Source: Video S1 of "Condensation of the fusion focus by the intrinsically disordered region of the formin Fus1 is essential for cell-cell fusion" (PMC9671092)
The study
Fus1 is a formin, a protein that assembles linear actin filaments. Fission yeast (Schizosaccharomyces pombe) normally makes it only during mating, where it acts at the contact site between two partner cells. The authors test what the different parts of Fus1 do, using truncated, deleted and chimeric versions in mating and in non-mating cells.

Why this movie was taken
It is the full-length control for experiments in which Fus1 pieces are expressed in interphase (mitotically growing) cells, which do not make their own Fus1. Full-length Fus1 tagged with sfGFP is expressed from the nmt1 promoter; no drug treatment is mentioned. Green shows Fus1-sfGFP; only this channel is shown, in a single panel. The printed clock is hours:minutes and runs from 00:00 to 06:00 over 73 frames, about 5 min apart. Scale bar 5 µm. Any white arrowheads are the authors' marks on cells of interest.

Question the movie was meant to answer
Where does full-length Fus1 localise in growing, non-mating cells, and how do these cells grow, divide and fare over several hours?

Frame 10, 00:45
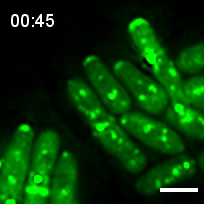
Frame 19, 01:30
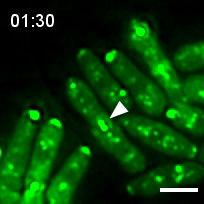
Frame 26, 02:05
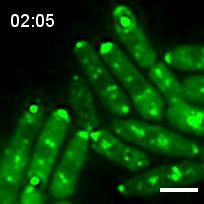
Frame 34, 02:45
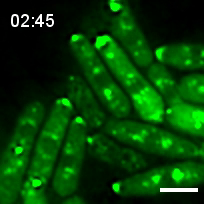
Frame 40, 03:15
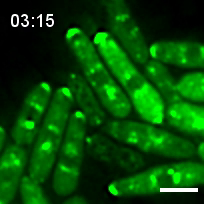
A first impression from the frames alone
Compact Fus1 foci leave poles and travel micrometres as single bodies while broad old-end caps stay. Frames: rounded foci shift about 3-7 µm inward, much of it within one or two 5-minute intervals, without visibly fragmenting. Crescent caps on growing old ends usually stay until division begins. Inference: Fus1 may exist in two states, a cortical cap held by polarity factors and a cohesive body that can detach and be hauled by myosin V or pulled on actin bundles it nucleated. A formin focus that carries its own aster could be reeled along other cables or the ring. Established: in mating the focus depends on myosin V and actin; long-range release in interphase is not given in the background.

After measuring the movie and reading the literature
Bright Fus1 bodies leave cell ends and relocate
In one film of growing yeast made to produce the mating protein Fus1, a compact bright lump at a cell end disappeared and a similar lump appeared 3-7 micrometres inside the cell within minutes in 5 of 9 cases followed, while broad caps at other cell ends stayed in place.

Two things come first. The cause of the movement could not be tested: the movie has one channel, five-minute steps and no drug. And 5 of 9 compact bodies that I followed left their place; 3 stayed and 1 moved only 1.6 µm. The five come from three lineages in one field, so I claim nothing about how common this is.

Fus1 normally holds an actin aster at the contact between mating cells. Made in growing cells, it forms a focus at one pole or at the division site. The movie suggests that the same body can occupy these places in turn. In the central cell it is at the pole in frame 6 and a body is at mid-cell, 6.8 µm away, in frame 7; with nothing between, this could be loss and reassembly. In the middle lower-left cell it is caught on the way over frames 7-10, in the left cell over frames 28-30, and in a daughter over frames 37-39. The left cell's body later goes inward, back, and vanishes. By contrast 7 broad caps made 0 of 136 steps above 1.5 µm, even with a wider search. Drift and focus are excluded: the only upset is at frames 58-59.

The first reader's two-state idea is only partly supported. A body and a cap can lie apart in one tip. But when the left cell's body vanished, its old-end cap rose 42% in one interval, a size not reached in 136 ordinary cap intervals with the wide search, though once with the narrow one. One event with clipped pixels suggests exchange; it cannot prove it. Caps also collapse at division.

Hauling by myosin V or on actin is untested. Passive drift after release is about equally likely, since aggregates in this yeast are described as diffusing. Three departures precede division and may follow the usual change of polarity; two do not fit that.

The source states that CRY2-Fus1 foci detach and move away in mating cells (seen), and its Fig 2F shows a Fus1 body inside a vegetative cell, without describing travel. Foci lacking capping protein also detach, and For3 dots move inward. What remains new is a modest extension: release and two-way relocation of full-length Fus1 in growing cells. Imaging every few seconds with actin and Myo52, with and without latrunculin, would decide between hauling, drift and reassembly.

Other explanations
Probabilities below refer to separate questions (identity, force, trigger) and do not sum to one.
1. Identity: loss at the pole and new assembly elsewhere, about 25%. For: A has no intermediate; C2's body fades before the cap brightens, so exchange through the cytoplasm is possible there. Against: intermediates in B, C, B2. Needed test: imaging every 5-10 s or photoconversion; cannot be run here.
2. Force: passive drift after release, about 40%. For: PMC4060992 describes S. pombe aggregates as drifting by diffusion alone and rarely splitting; C2 goes in and out. Against: dwell steps of 0.2-0.5 µm alternate with 4-7 µm jumps. But tethering plus release would give the same mixture, and the windows are selected, so this does not refute diffusion. Needed test: fast tracking with and without latrunculin, myo52 deletion, microtubule loss; cannot be run here. The source's latrunculin test (Fig 1D) found that foci persist; it was a 5 min treatment scored for presence, not motion.
3. Trigger: normal switch of polarity from tip to middle at division, about 35%. For: 3 of 5 (A, B, C) move to the future division site before septation, and B's band precedes its arrival; caps fall when rings form. Against: 2 of 5 (B2, C2) move after one division and well before the next.
4. Drift, focus or display artefact, under 5%: the only focus upset is frames 58-59 and caps do not jump. Dark rings round bodies look like sharpening or deconvolution.

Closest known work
Nearest opened: PMC9671092 itself (source). Same: compact Fus1 foci leave the cortex and move away. Differs: CRY2 replacements in mating pairs, low actin and Myo52, explained by excess solidity. Left as new: native-sequence, overexpressed full-length Fus1 in growing cells; moves both ways; possible rejoining of a cap (n=1).
PMC5409535 (opened): Myo52-labelled focus often detached from the tip in acp2Δ mating cells; crescent becomes focus in wild type. Differs: mutant, mating, other marker.
PMC2605553 (opened): For3 dots leave tips and follow retrograde cable flow. Differs: small dots on a seconds scale.
PMC4060992 (opened): aggregates diffuse and fuse; supports the passive rival.
PMC8015250 (opened): actin-cable-dependent nuclear movement, not Fus1.
From memory only: motile interphase spot of formin Cdc12 reaching the division site (Chang 1999). Not retrieved; a lead that could reduce novelty further.

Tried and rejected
Intensity conservation: rejected, clipped. Kurtosis of steps: rejected, selected windows. First cap control: one of seven tracks was off target and the radius limited jumps; rerun in a check with the same result. Automatic spot steps in mmc3: spot identity unreliable; not used. The top cell's elongated mass, frames 7-13: identity uncertain; not counted as travel.
Measurements against my reading: A has no intermediate; 3 of 9 episodes never left and 1 barely moved; C2's body vanished; the narrow-radius cap control gave one 55% rise; 5 departures come from only 3 lineages.
Ten searches found no report of full-length Fus1 focus release in growing cells; older papers outside the open collection could not be checked.

